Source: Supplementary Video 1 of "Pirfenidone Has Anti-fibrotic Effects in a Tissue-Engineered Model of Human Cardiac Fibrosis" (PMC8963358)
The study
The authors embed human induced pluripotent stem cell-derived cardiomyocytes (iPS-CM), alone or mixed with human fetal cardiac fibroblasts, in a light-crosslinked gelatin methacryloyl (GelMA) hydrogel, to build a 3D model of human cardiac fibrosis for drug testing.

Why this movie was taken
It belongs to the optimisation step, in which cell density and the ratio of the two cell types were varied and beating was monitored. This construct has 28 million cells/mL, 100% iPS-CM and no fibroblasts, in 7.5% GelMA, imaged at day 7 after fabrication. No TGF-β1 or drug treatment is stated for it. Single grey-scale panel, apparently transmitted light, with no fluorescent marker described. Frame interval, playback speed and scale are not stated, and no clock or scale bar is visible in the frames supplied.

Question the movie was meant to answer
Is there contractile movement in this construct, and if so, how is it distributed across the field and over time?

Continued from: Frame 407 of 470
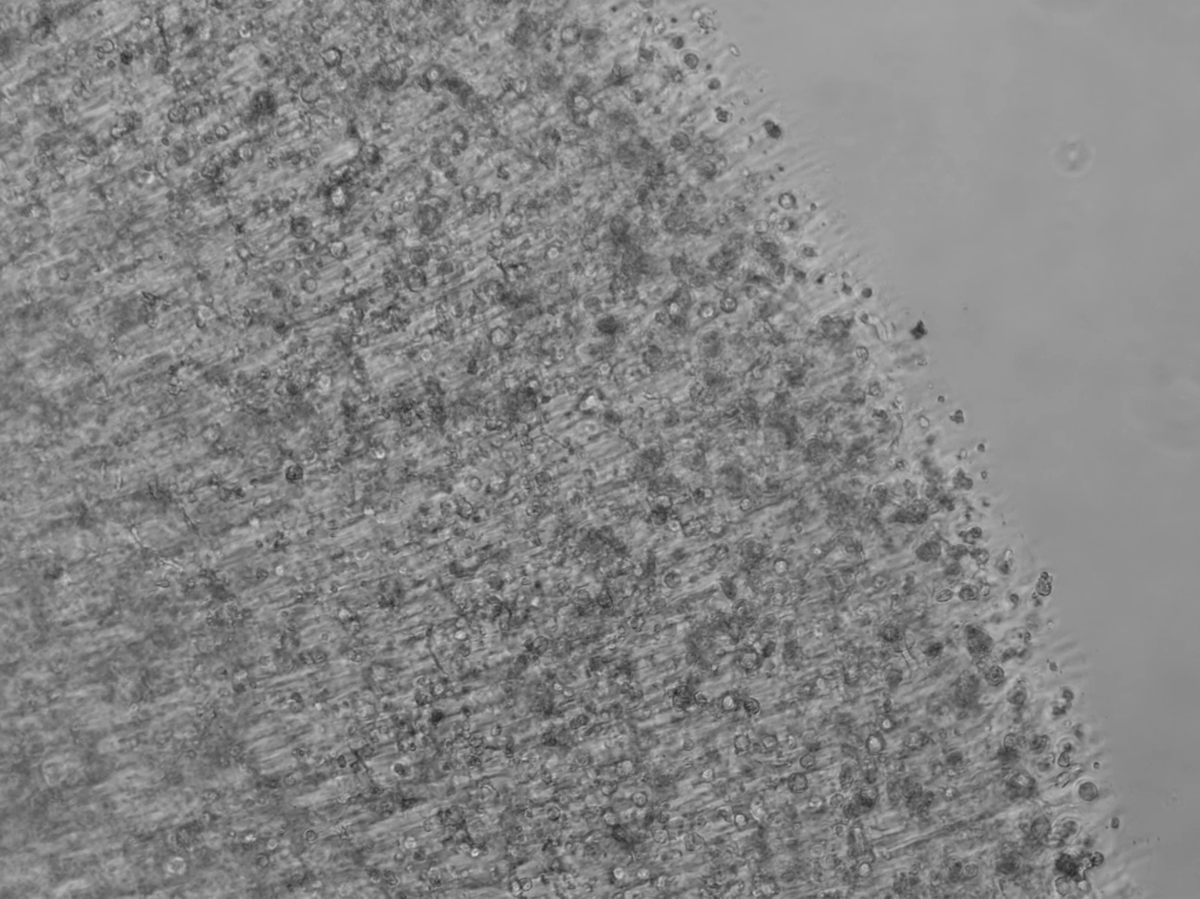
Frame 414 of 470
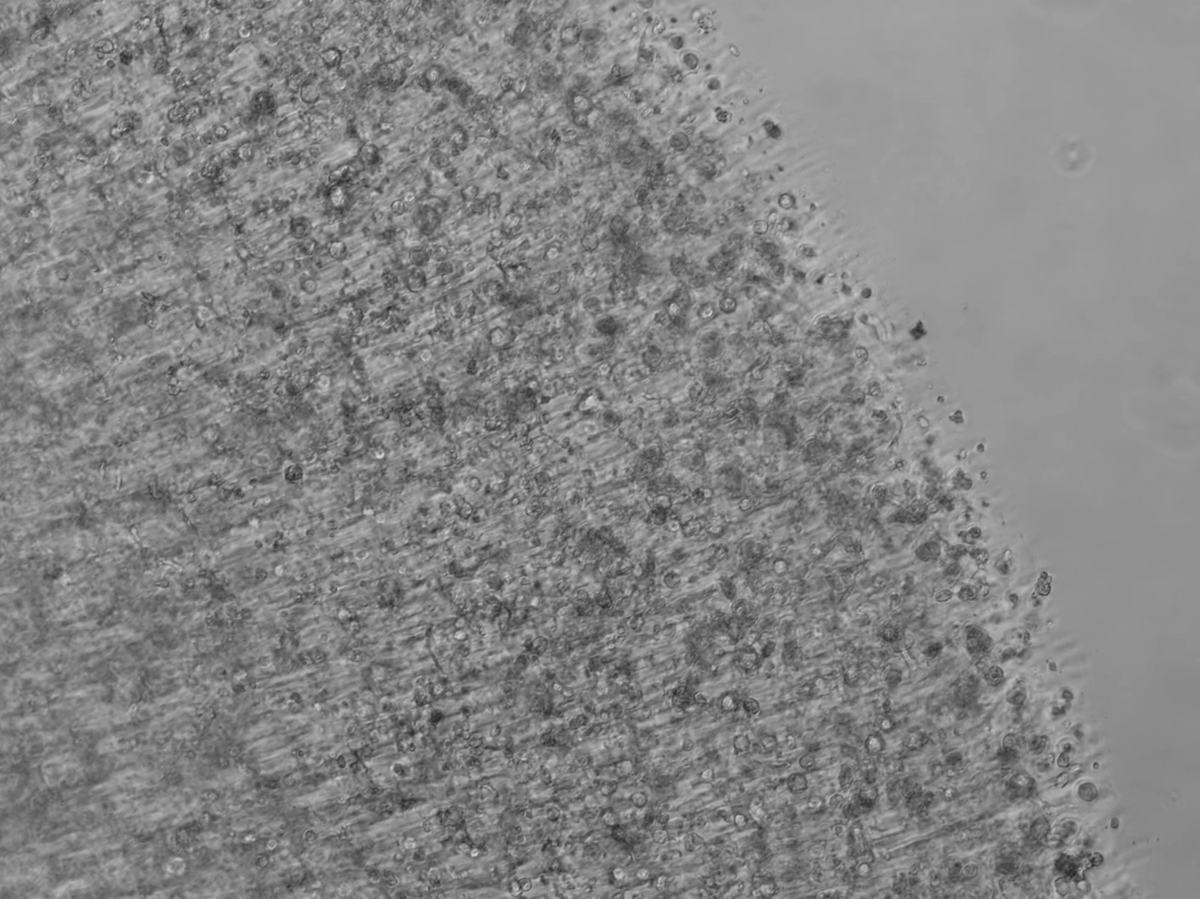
Several cardiomyocyte groups release their tension here. The deep rounded pair, the clump near the border and the deep fast patch all relax at about frames 409 to 410, and the dark clump beside the border finishes its brief twitch at about 412. Against these releases, a site in the near-border interior starts to shorten at about 410, and another in the mid-interior at about 412.

The shared release of three widely separated groups looks like synchrony, but they began at different times, about 387, 397 and 398, and their rhythms are unlike. Coincidence is therefore the better reading. Recoil in each place brings the cells back close to their resting outlines, so the surrounding GelMA is probably acting as an elastic spring that restores length once myosin detaches.

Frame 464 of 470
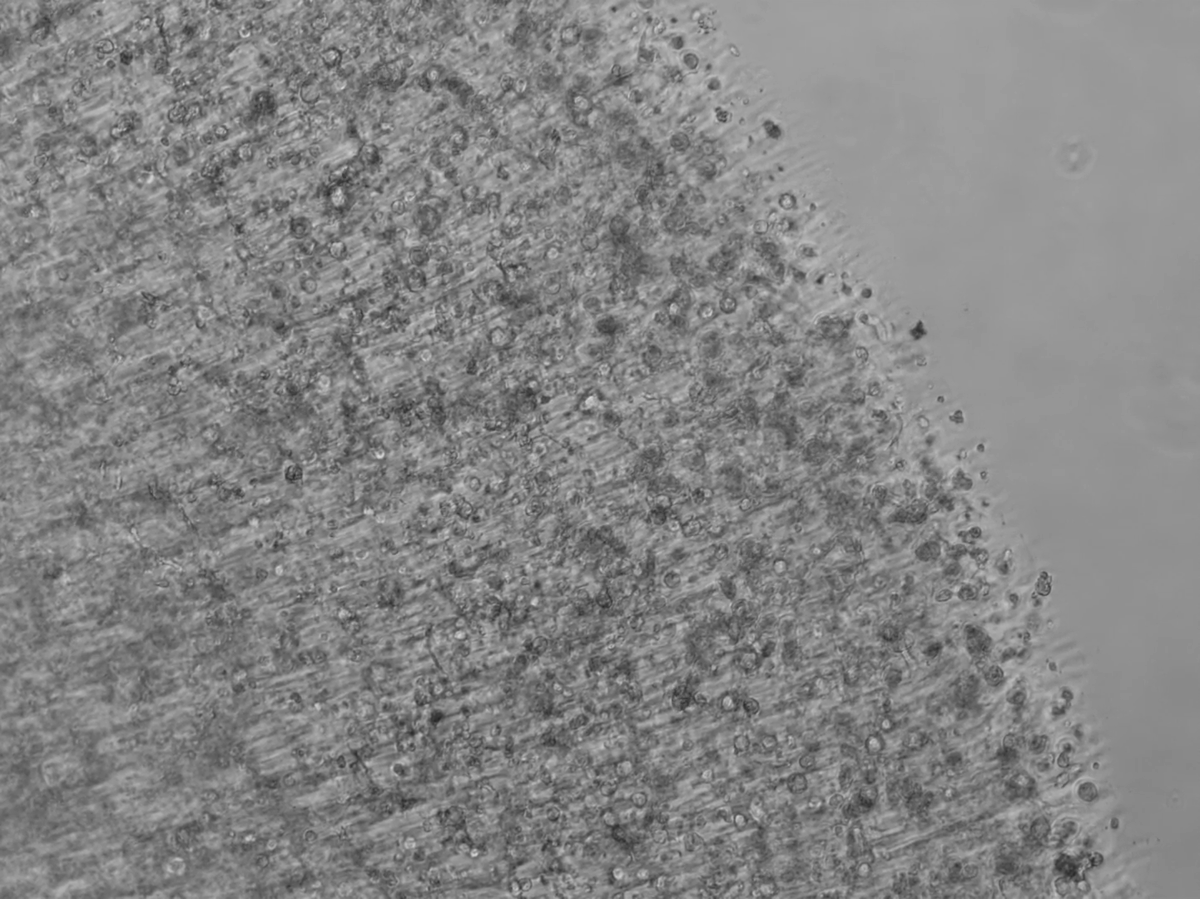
The cardiomyocytes continue to beat as separate patches to the end of this stretch. The deep fast patch contracts near frame 440, two interior spots shorten within about 423 to 442, and the clump near the border contracts at about 447 to 462. The rounded cell of the slow cluster draws in again near 442, while the mid-interior clump rests throughout. The free border neither pulls in nor recoils as a whole.

So far, then, the movie's question has a two-part answer: there is contractile movement, spread through much of the interior and near the border, but it is small and has no common rhythm. Encapsulation may explain part of this. Dissociation breaks cell contacts, and cells fixed apart in the gel may rebuild their own sarcomeres without regaining junctions to neighbours. Calcium imaging with connexin-43 staining would test whether these patches are electrically separate.

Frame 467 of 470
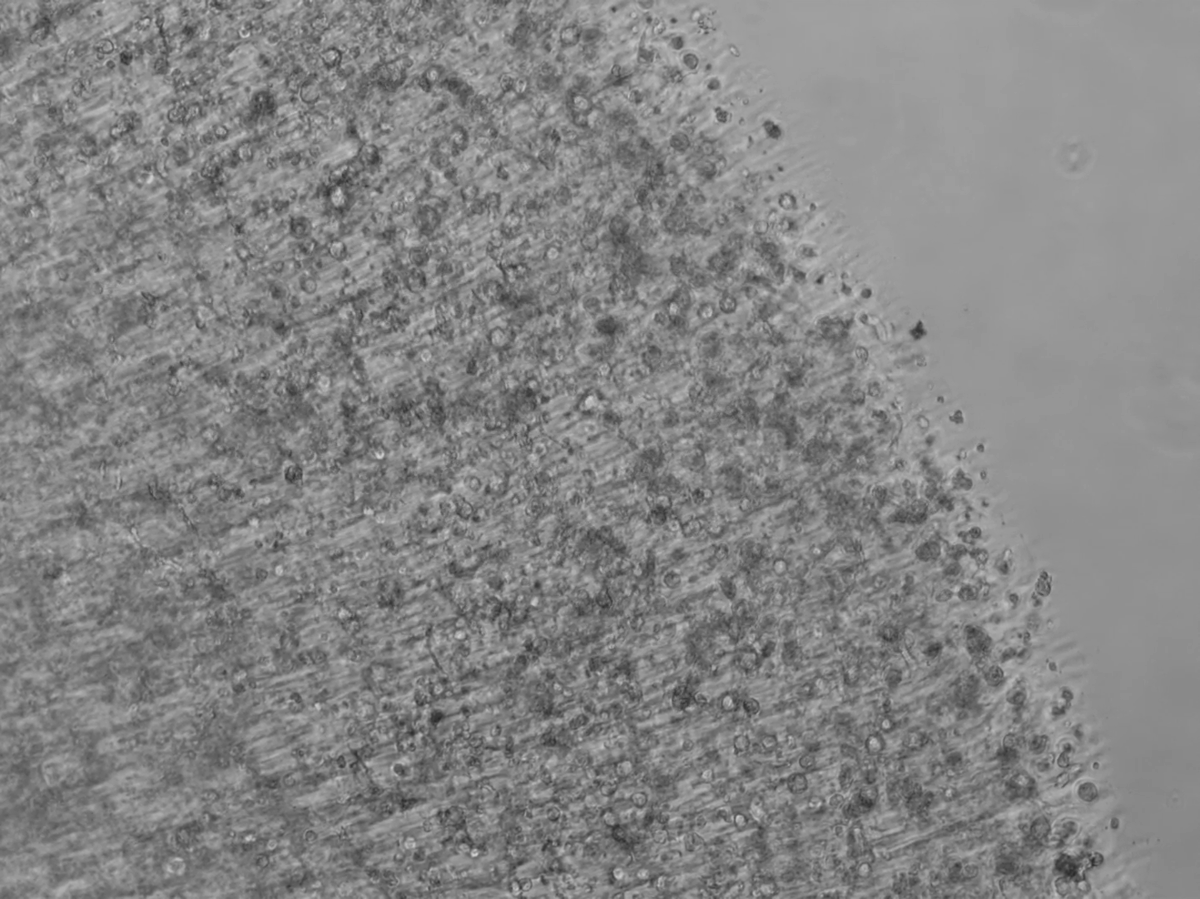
Over these three frames the cardiomyocyte groups hold their states. The rounded cell of the slow cluster is still shortened, as are several other interior sites, while the mid-interior clump remains relaxed. No active site clearly starts or finishes a contraction, and the slight softening of interior outlines is not shortening.

This brief steadiness does not mean that beating has stopped. Contractions last ten frames or more, so a few frames can easily fall within the held or resting part of each. Cells caught shortened beside cells caught relaxed still show the same lack of a common phase, but nothing new can be learned here about rhythm or about why the patches are uncoupled.

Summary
Human iPS-derived cardiomyocytes sit in light-crosslinked GelMA, which offers adhesion sites but resists their pull. In other preparations, such cells beat when spontaneous action potentials raise cytosolic calcium and actomyosin shortens the cell. Gap junctions share the beat between touching cells, and adhesions pass force to the matrix.

Here many small patches beat, each on its own. Over eighty rhythmic sites can be followed once the faint shared shake of the field is removed. Each moves by about a tenth of a rounded cell's diameter or less and recoils to its starting place, and the movement fades within a few cell diameters. In a mid-interior group (about frames 126 to 152, 254 to 278 and 376 to 401) the cells move toward each other, as shortening requires. A deep patch repeats about every 36 frames, a clump near the border every 54, a deep pair of rounded cells every 110.

The patches share no rhythm: between about one-sixth and one-third are shortened at any moment. The border never pulls in as a whole and no compaction builds up. Frame interval is unknown, and the image refreshes only every third or fourth frame, so times stay in frames.

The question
There is contractile movement, scattered through the interior and reaching the border region, throughout the movie. It is not synchronised. Neighbours three cell diameters apart can keep unlike rhythms (for example one cell shortened from 137 to 207 while the next beat and relaxed), and only a few close pairs move together. A companion movie at the same cell density, with 30% fibroblasts at day 6, shows the whole field moving in one rhythm with much larger displacement, so the lack of a shared beat here is not a failure to detect one.

The movie does not show why the patches are separate. Missing gap junctions, gel between cells and the absence of fibroblasts all fit. Bodies without visible movement may be non-myocytes, dead, out of focus or too firmly held, and one field of one construct cannot speak for others.

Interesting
Rates and twitch lengths vary widely: some sites stay shortened for about ten frames, others for sixty or more. Isolated stem cell-derived cardiomyocytes also have widely spread interbeat intervals (PMC8178324). Confidence that the rhythms differ is high; that each patch has its own pacemaker is likely but unproven. Calcium imaging with pacing, plus connexin-43 staining, would test it.

Two spots about four cell diameters apart in the mid-interior contract together, unlike most of the field. They could share gap junctions, belong to one long cell group, or one could drag the other. Confidence in the shared timing is high, in the cause low. Voltage imaging while one spot is locally stopped would distinguish these.

A rounded cell near the free border creeps by about a fifth of its diameter over the movie relative to its neighbours, without recoil, and its internal bright spot fades as if it were turning. A particle in the medium drifts in a similar direction, so the cell may be loosely held and carried by flow or settling. Confidence in the movement is high, in the cause low to moderate. Tracking it with the flow stopped, plus an adhesion stain, would test this.

